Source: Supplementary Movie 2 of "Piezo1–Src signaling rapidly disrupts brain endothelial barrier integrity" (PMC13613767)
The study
The authors treat cultured human brain microvascular endothelial cells (HBEC-5i line) with Yoda1, a chemical agonist of the Ca²⁺ channel Piezo1, with or without kinase inhibitors, and study protein phosphorylation, cell junctions and barrier function. They also use a mouse model of cerebral ischemia and reperfusion.

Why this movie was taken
It is the Yoda1 condition (15 µM, no inhibitor) of a live-imaging set; the companion movies show control cells and cells given Yoda1 plus the Src inhibitor saracatinib. One panel, greyscale, apparently label-free transmitted light; no fluorescent marker is mentioned. The field is a crowded cell layer. Scale bar 100 µm. No clock is printed and the frame interval is not given in the main text; the control movie is described as a 40-min recording, but this one's length is not stated. It is not stated whether Yoda1 was added before or after the first frame.

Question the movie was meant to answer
Do the shape of the cells and the contacts between them change during exposure to Yoda1, and if so how, when and where?

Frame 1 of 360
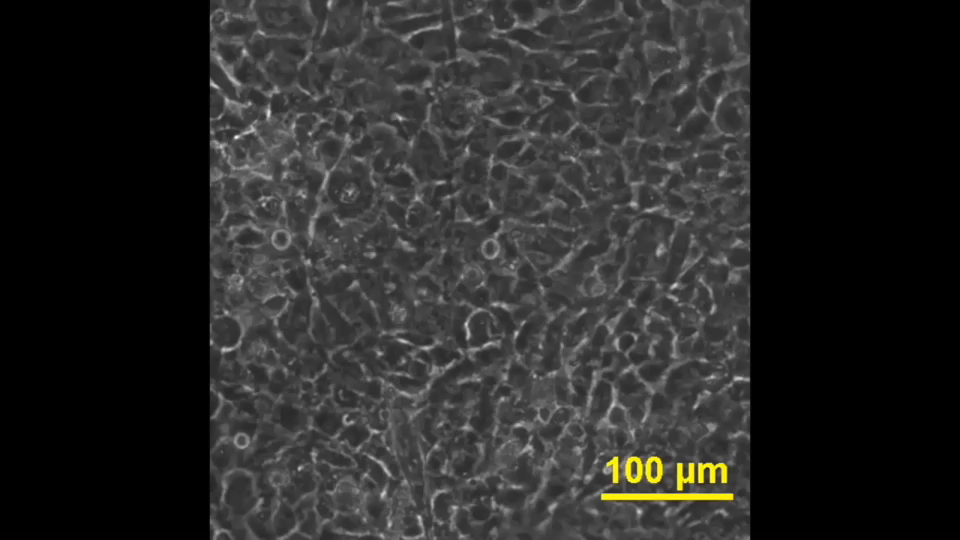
Brain microvascular endothelial cells line cerebral capillaries and seal them by joining edge to edge: VE-cadherin adherens junctions and claudin/occludin tight junctions, anchored to cortical actin, keep the barrier closed. Piezo1, a stretch-gated cation channel in their membrane, normally opens under flow or membrane tension. Yoda1 favours its open state without added force, so Ca²⁺ should enter. In other endothelia, Ca²⁺ entry can drive actomyosin contraction through myosin light-chain kinase and RhoA, and Src-family kinases can phosphorylate junction proteins and loosen adhesion. The movie asks whether cells then contract, round or separate.

For now the HBEC-5i layer is crowded and essentially confluent. Most cells are polygonal or short spindles, roughly 15–30 µm across, and press against neighbours along bright, phase-like borders; a few long, thin cells run between or over them. I see no clear cell-free gap, although label-free contrast cannot show whether the junctions are sealed, and overlapping cells could hide small openings. The layer is already uneven: a few compact, bright-rimmed round bodies are probably loosely attached or dying cells, and some cells look granular. Because the time of Yoda1 addition is unknown, this frame is a reference for later change, not a proven untreated baseline.

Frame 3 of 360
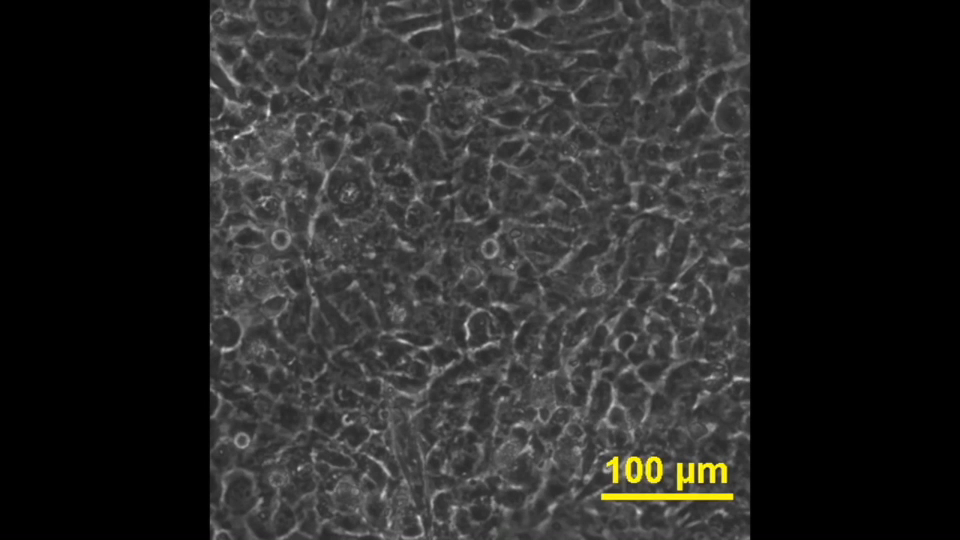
The endothelial layer keeps its shape and contacts over these first frames. The same polygonal and spindle cells meet the same neighbours along unchanged borders, the long thin cells stay stretched between them, and the loosely attached round bodies have not moved. No cell has visibly contracted, rounded or pulled away. The cell interiors look more finely grained, but this comes with a general sharpening of the image, so I would not read it as vesicle formation or blebbing.

This stillness does not show that Piezo1 is inactive. If the recording runs about as long as the 40-min control, two frame steps cover only some 10–15 s. Channel opening and Ca²⁺ entry can happen within that time but are invisible without a Ca²⁺ indicator, whereas contraction and junction remodelling in other endothelia usually take minutes. The cells may therefore be unstimulated, or already signalling without yet changing shape.

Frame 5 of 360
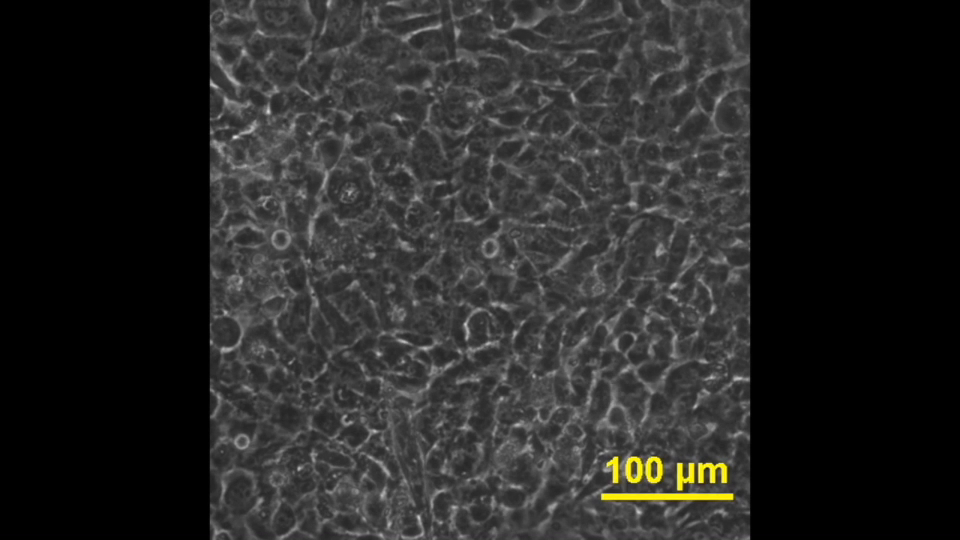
The endothelial layer is still mechanically quiet: the pull of each cell's actomyosin cortex remains balanced by its neighbours and its attachment to the substrate, so no cell has shortened, rounded or parted from its contacts. The long, thin cell running beside the large cell with a granular centre is a useful check. Its tapered process keeps its length and its position against the adjoining cells, whereas a contracting or detaching cell would probably draw such a process in. The polygonal borders around it also keep their corners and partners. Their slightly softer contrast is shared across the layer, so it is not evidence of thinning junctions.

Any Piezo1 opening, Ca²⁺ entry or early kinase signalling would be invisible here. The stillness therefore says only that such signalling, if under way, has not yet produced a shape change I can resolve.

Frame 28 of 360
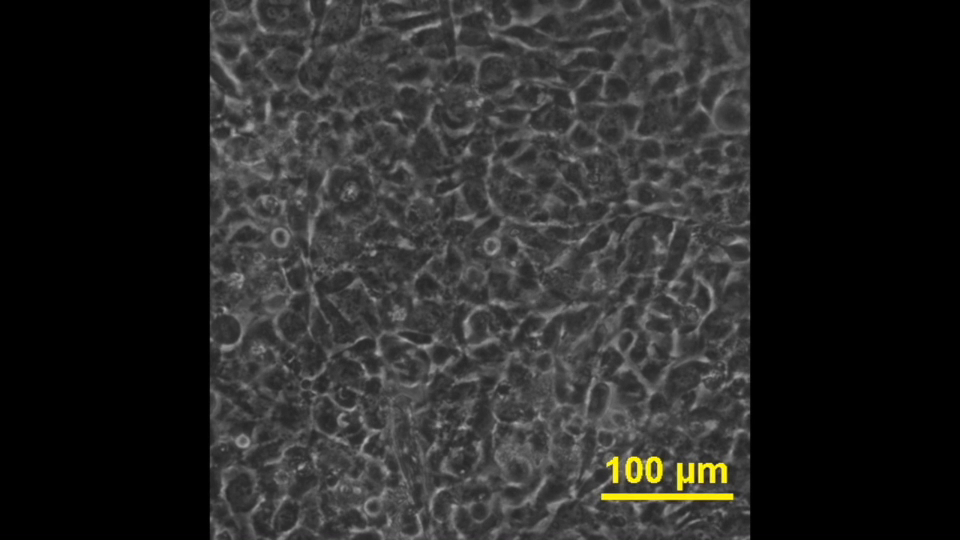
The endothelial layer is no longer entirely still: some cells are changing shape while the sheet stays closed. Toward the lower right, an elongated cell becomes a smoother, more compact oval beside a widening pale zone, and a small dark rounded profile emerges near the middle of the layer. Much of this develops by about frame 17, with slower change afterwards. The long, thin process that served as a check on stability changes too: its upper part fades between about frames 8 and 20 while its lower part stays bright, so it is drawing back, thinning or sinking beneath a neighbour. In the upper part of the layer, several cells show rounder, clearer outlines but still meet their neighbours. The loosely attached round bodies hardly move, so the whole field has not simply shifted.

If the recording lasts about 40 min, this interval is roughly 2.5 min, long enough for Ca²⁺-driven actomyosin to raise cortical tension. That is a plausible early Yoda1 response, but swelling or ordinary cell movement could also contribute, and softening of some bright borders may partly reflect focus. The pale zone could be a thinly spread neighbour rather than bare substrate, so I would not call it a gap.

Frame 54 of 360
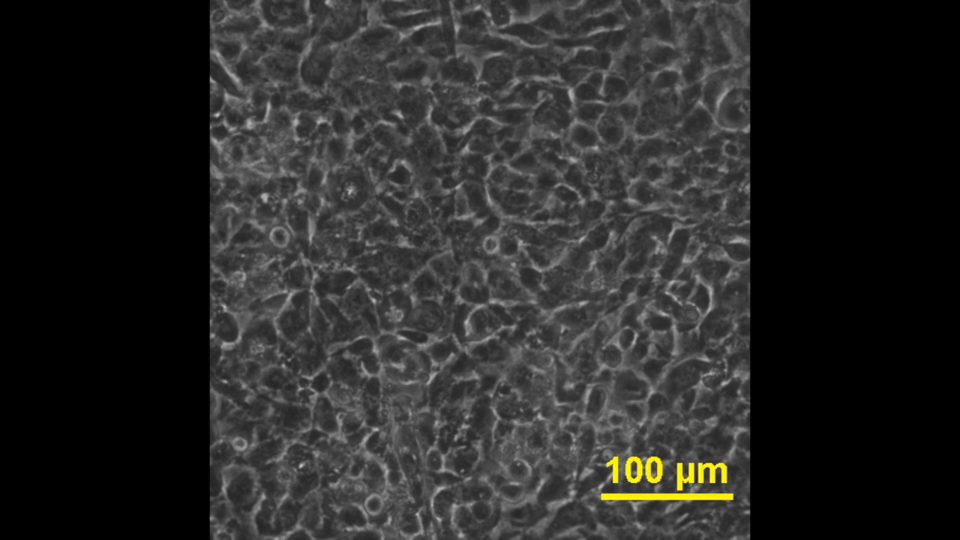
The endothelial layer is reshaping cell by cell, without a coordinated retraction. Beside the compact oval cell, the pale zone narrows as a neighbouring dark polygonal cell becomes broader and more sharply outlined, but a second pale, smooth strip widens by about frame 41 between that polygonal cell and the smaller cells above it. The pale space is therefore being moved around rather than simply filled. Near the middle of the lower half, an irregular bright border beside a rounded cell, present since the start, straightens by about frames 35–41 and stays straight, as expected of a contact pulled taut. Left of centre in the upper half, a small dark angular cell with a bright rim emerges gradually, clearest from about frame 50.

Local actomyosin tension, with neighbours yielding or spreading in compensation, could explain this mixture while the sheet mostly stays closed. Yoda1-driven Ca²⁺ entry could feed it, but ordinary crowding movements could too. Only the lower part of the long process remains distinct, so it no longer demonstrates stability. The pale strip may be thin cytoplasm or substrate between separating cells; label-free contrast cannot say, so I see no definite separation.

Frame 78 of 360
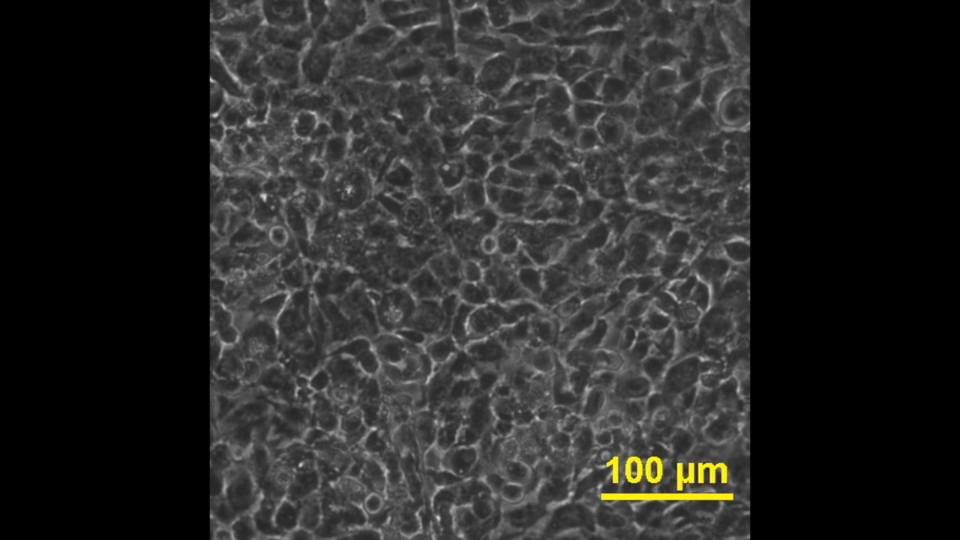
More endothelial cells are now drawing into compact, smoothly outlined shapes, and pale spaces open beside some of them. The dark polygonal cell that had been broadening beside the compact oval cell reverses: it shrinks to a smaller oval from about frame 66, and pale margins border it. Just above, a round cell loses its outline by about frame 62, and a flat, pale profile with a pointed edge appears there by frame 70 to 74, perhaps a neighbour spreading over or under it. Farther up in the same cluster, a dark elongated cell and a small bright-rimmed oval come to flank a smooth, featureless patch that is roughly 15 µm wide by frame 78. A similar pale patch has opened in the upper half, right of centre, beneath a granular cell. Other rounded outlines emerge in the upper half, including one left of centre at about frame 70.

Rising cortical tension would pull cells inward and could part them where adhesion yields. In other endothelia Yoda1 withdraws VE-cadherin from junctions [PMC6600969], so small gaps are a plausible outcome here. But a thin, flat neighbour would look equally smooth, and swelling or normal turnover could also round cells, so these patches are candidate gaps, not proven ones.

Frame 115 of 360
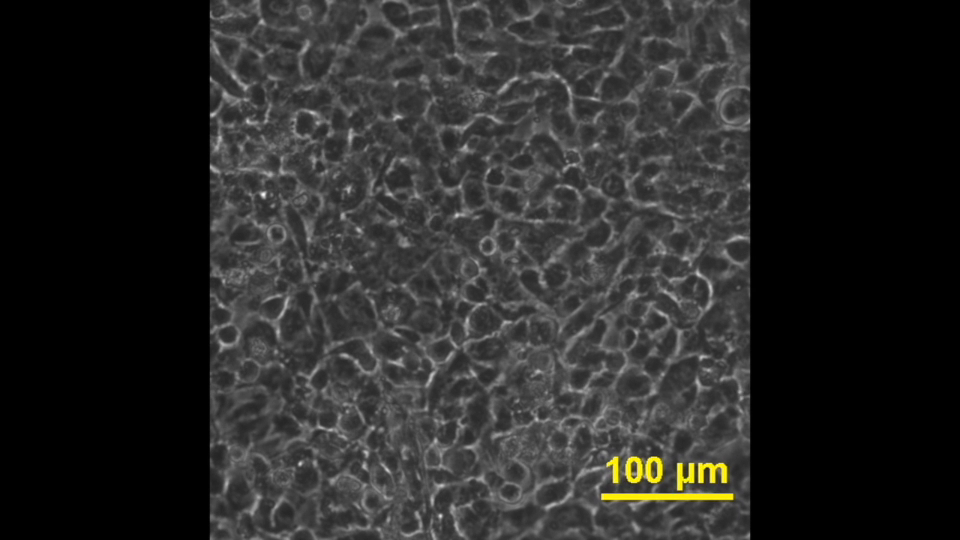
The endothelial cells now behave in opposite ways side by side: some compact, others stretch or lose their rounded outline, so this is exchange of space within the sheet, not uniform contraction. In the lower right, the pale pointed profile loses its tip and becomes a rounded margin by about frame 90, while the compact oval cell below it loses its crisp outline by frame 115. Right of centre, a long, narrow cell margin emerges by about frame 97 and persists among shorter cells. The smooth pale patches that opened between rounding cells, one in the lower right cluster and one in the upper half, neither close nor spread by frame 115, so whatever parted or thinned there is holding its position.

Below centre, a dark, bright-rimmed sphere roughly 8–10 µm wide appears by about frame 82 and is fainter but still present at frame 115. It shifts about 7 µm relative to the cells around it, which suits a loose body resting on the layer better than a bleb fixed to one cell. Higher up, a small cell gains a beaded bright rim, perhaps blebbing or early death. Yoda1-driven contractility could contribute, as could turnover; most neighbours still abut, and the pale patches remain only candidate gaps.

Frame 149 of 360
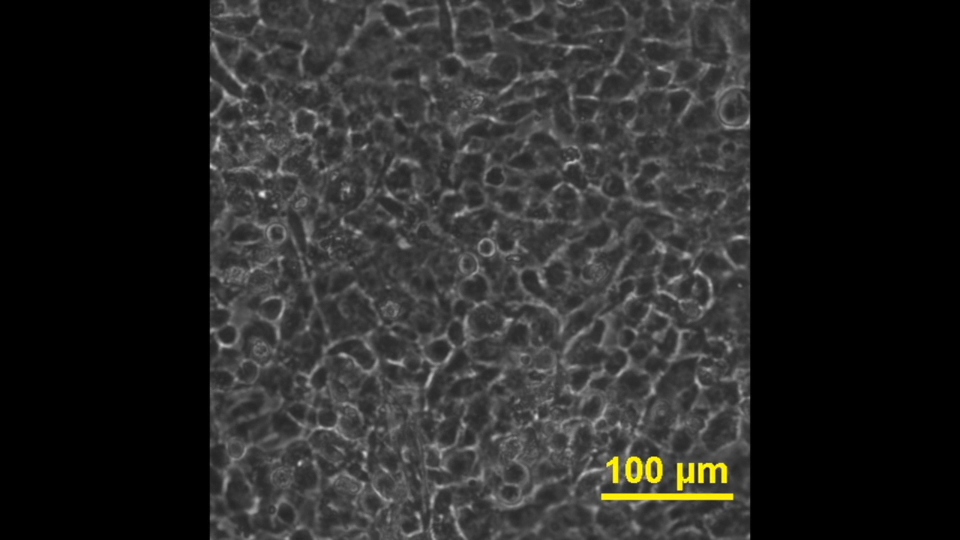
Loose material is moving over this layer while the cells below reshape in place: a pale, shape-changing profile travels across the endothelial cells instead of contracting where it lies. Beside a small dark cell in the upper middle at about frame 121, it is smeared at 126, passes above that cell by 132 and lies farther up by 138–143, roughly 65 µm in about 22 frames; by 149 it is indistinct. If the movie lasts 40 min, that is more than 25 µm/min, far too fast for ordinary endothelial migration, and the cells it passes do not move with it. It is therefore probably a detached body or debris carried by the medium.

Near the centre, an oval body with a pale rim gradually becomes distinct by about frame 132 and persists, while the notched cell below becomes a fuller, rounded profile. Local contraction or loosening adhesion could produce this rounding, and Yoda1 may contribute, but cell turnover could too. The two smooth pale patches between rounded cells are still there at frame 149, the lower right one edged by the same dark elongated cell. Elsewhere neighbouring cells abut, and no patch has grown into a field-wide opening.

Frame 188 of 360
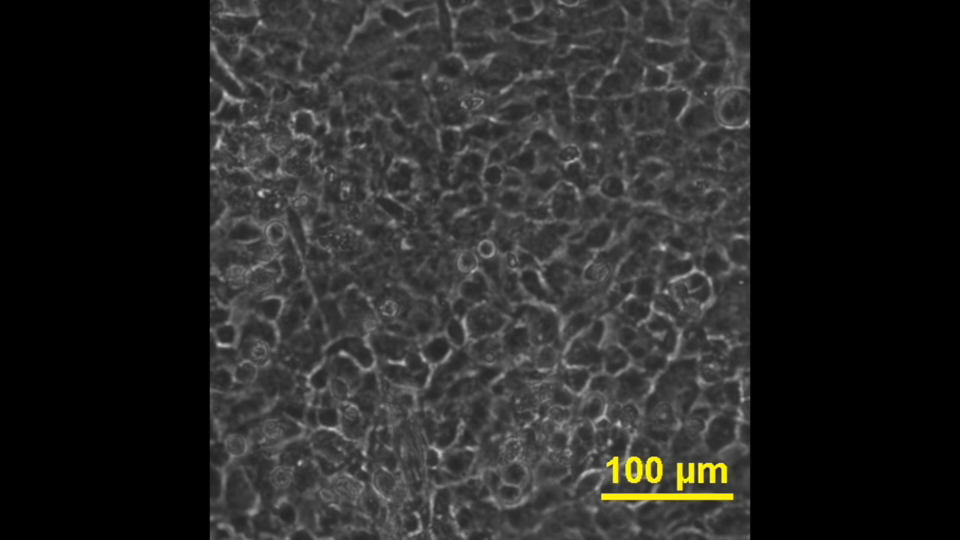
Stretching and rounding continue side by side among the endothelial cells. In the lower part of the layer, left of centre, the long parallel lines that have marked one strip since the start resolve by frame 188 into a dark striated band roughly 25 µm wide running along the long cells. Because the strip was there before, this is sharper visibility, not new order. Folded membrane, aligned stress fibres or stacked thin processes could look like this, but label-free contrast cannot identify actin.

To its left, toward the edge of the field, a pale body with concentric inner lines appears at about frame 162, lies about 18 µm away by frame 169 and then stays over the dark elongated cells. That jump suits a loose body settling on the sheet, not a cell spreading into it. The long narrow margin right of centre softens but is still present at frame 188, so it is a stable cell boundary.

The curved cell beside the striated band barely changes, which argues against layer-wide contraction. The pale patch in the lower right cluster narrows to roughly 10–12 µm as its neighbours move in, so the opening is partly reversible. Yoda1 could be raising tension locally, but ordinary motility would also fit.

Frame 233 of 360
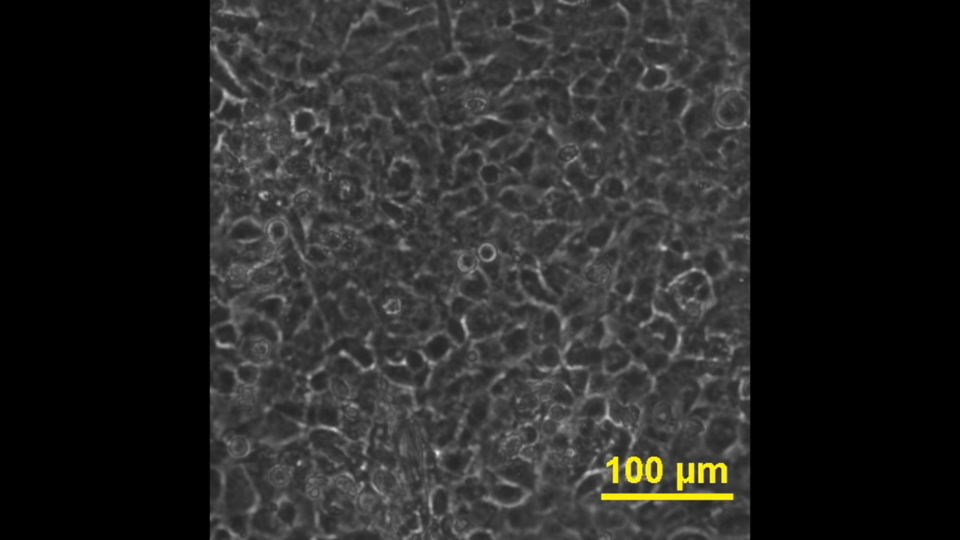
Two layers of behaviour now separate: mobile bodies move over the endothelial sheet, while cells within it keep trading shape. Toward the lower left, the pale body with concentric lines loses its outline by about frame 211, and smaller bright bodies shift through nearby positions until frame 225. By frame 233 a smooth, flat cell is visible there, probably lying underneath all along.

Other changes look like remodelling of the sheet itself. Beside the striated band, a narrow margin opens into a closed oval cell by about frame 218. To its right, the lower of two stacked round profiles broadens into a bright-edged oval while the upper one fades, and near the upper right a cell gains a compact, bright-edged outline by about frame 211. In the lower right cluster, the pale patch that had opened between two rounded cells is now only about 8 µm wide. Its closing shows that neighbours can recover such space, either by spreading into it or by being pulled together.

Local cortical tension could explain the compaction, with Yoda1 possibly contributing, but most neighbouring borders persist. I see no definite gap or layer-wide retraction.

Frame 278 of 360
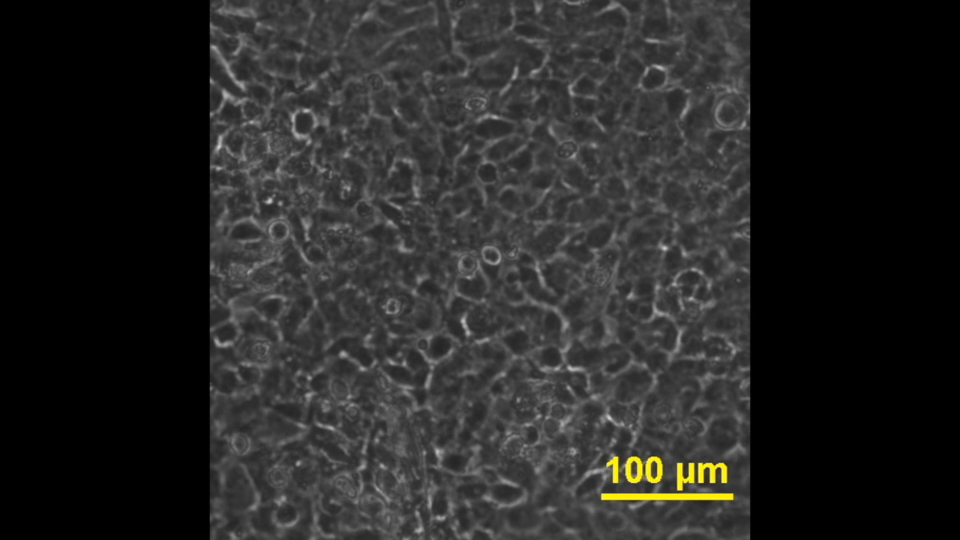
Individual endothelial cells keep gaining or losing roundness while their neighbours hold the sheet closed. Right of centre, the large lobed cell draws in steadily: its broad bright-rimmed arch, about 34 µm across at frame 233, is already narrower by frame 255 and a small arch by frame 278. Near the lower left edge, an angular dark cell ends as a rounder, bright-rimmed one. Left of centre in the lower half, the opposite happens: a small cell loses the bright crescent at its margin, and a longer dark profile occupies that place by about frame 255.

Rounding fits local actomyosin tension overcoming substrate adhesion, and elongation fits neighbours being pulled or spreading into the space. Yoda1-driven Ca²⁺ entry may feed this, but crowding could too. A round body about 8 µm wide comes to rest against an oval cell there at about frame 255. It had slid roughly 45 µm across the neighbouring cells since frame 236, passing over the oval cell itself, so it is the loose sphere seen below centre earlier and not a bleb growing from that cell. The striated band softens but stays in place, as it has from the start. I see no definite gap.

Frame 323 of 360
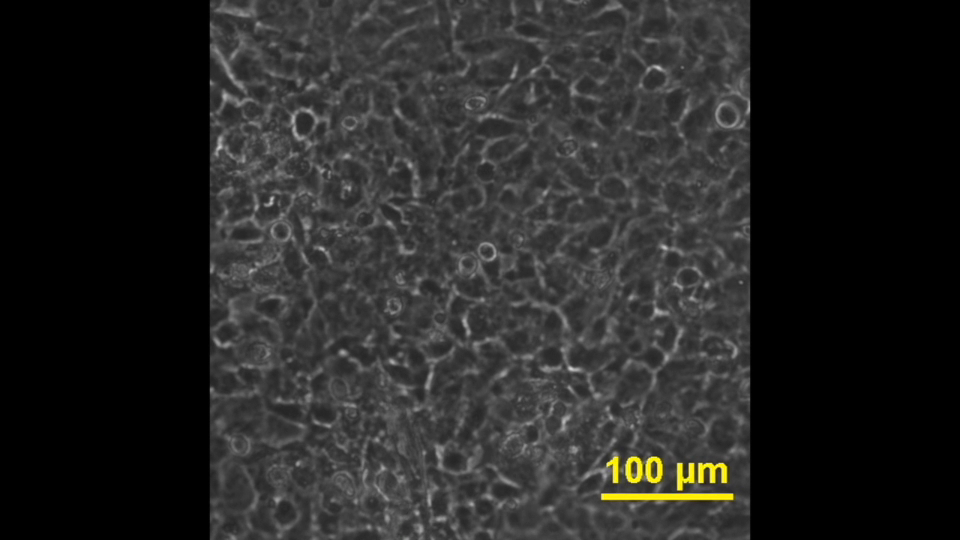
The sheet's own remodelling now separates clearly from traffic above it. The small round body resting against the oval cell moves off by about frame 301 and lies roughly 20–25 µm away by frame 323, as a loose body would. A pale ring, followed as one body, also crosses more than 200 µm of the layer between frames 285 and 323. Such steady travel past stationary neighbours fits medium currents.

Within the sheet, the lobed cell right of centre continues its rounding: a lower edge joins the ends of its arch by about frames 290–301, leaving a closed ring about 22 µm wide that is near 20 µm by frame 323. At the upper right edge, a second cell behaves alike on a larger scale. An inner ring about 20 µm wide becomes bright by frame 301 while the wider outline around it fades, as if a cell were condensing inside the space it once filled. Left of centre in the lower half, a bright, straight cell edge curves into a cup beneath a compact dark cell. Cortical tension or loss of adhesion could drive all three, and Yoda1 may contribute, but a few cells cannot show it. Most borders persist without a definite gap, so contraction remains local.

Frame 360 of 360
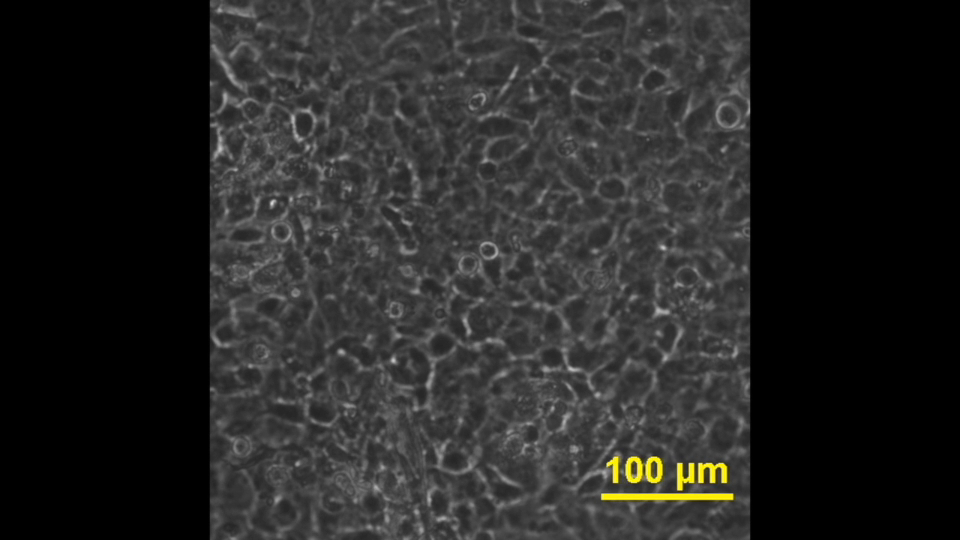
The endothelial layer ends as it has behaved throughout: single cells remodel inside a sheet that stays largely joined. Left of centre, a dark wedge-shaped cell and the compact cup-shaped cell beside it keep their positions, and the border between them sharpens by about frames 351–360, so this contact is being kept while the cup-shaped cell rounds. The round profile above them fades. Below centre, two dark lobes draw together into one fuller, rounded cell by about frames 347–360; the oval beside it only looks renewed, because a loose granular body that covered part of it has moved off.

The compact cell near the upper right loses brightness from its rim but not its rounded shape, so focus explains this better than respreading. The ring formed from the lobed cell persists at about 19–20 µm, so its rounding has nearly stopped. The drifting pale ring passes out of view by about frame 341.

I see no definite gap or coordinated retraction in this last stretch. Piezo1-driven tension remains plausible, but these shape changes alone cannot separate it from ordinary turnover, and subtle junction loosening would be invisible here.

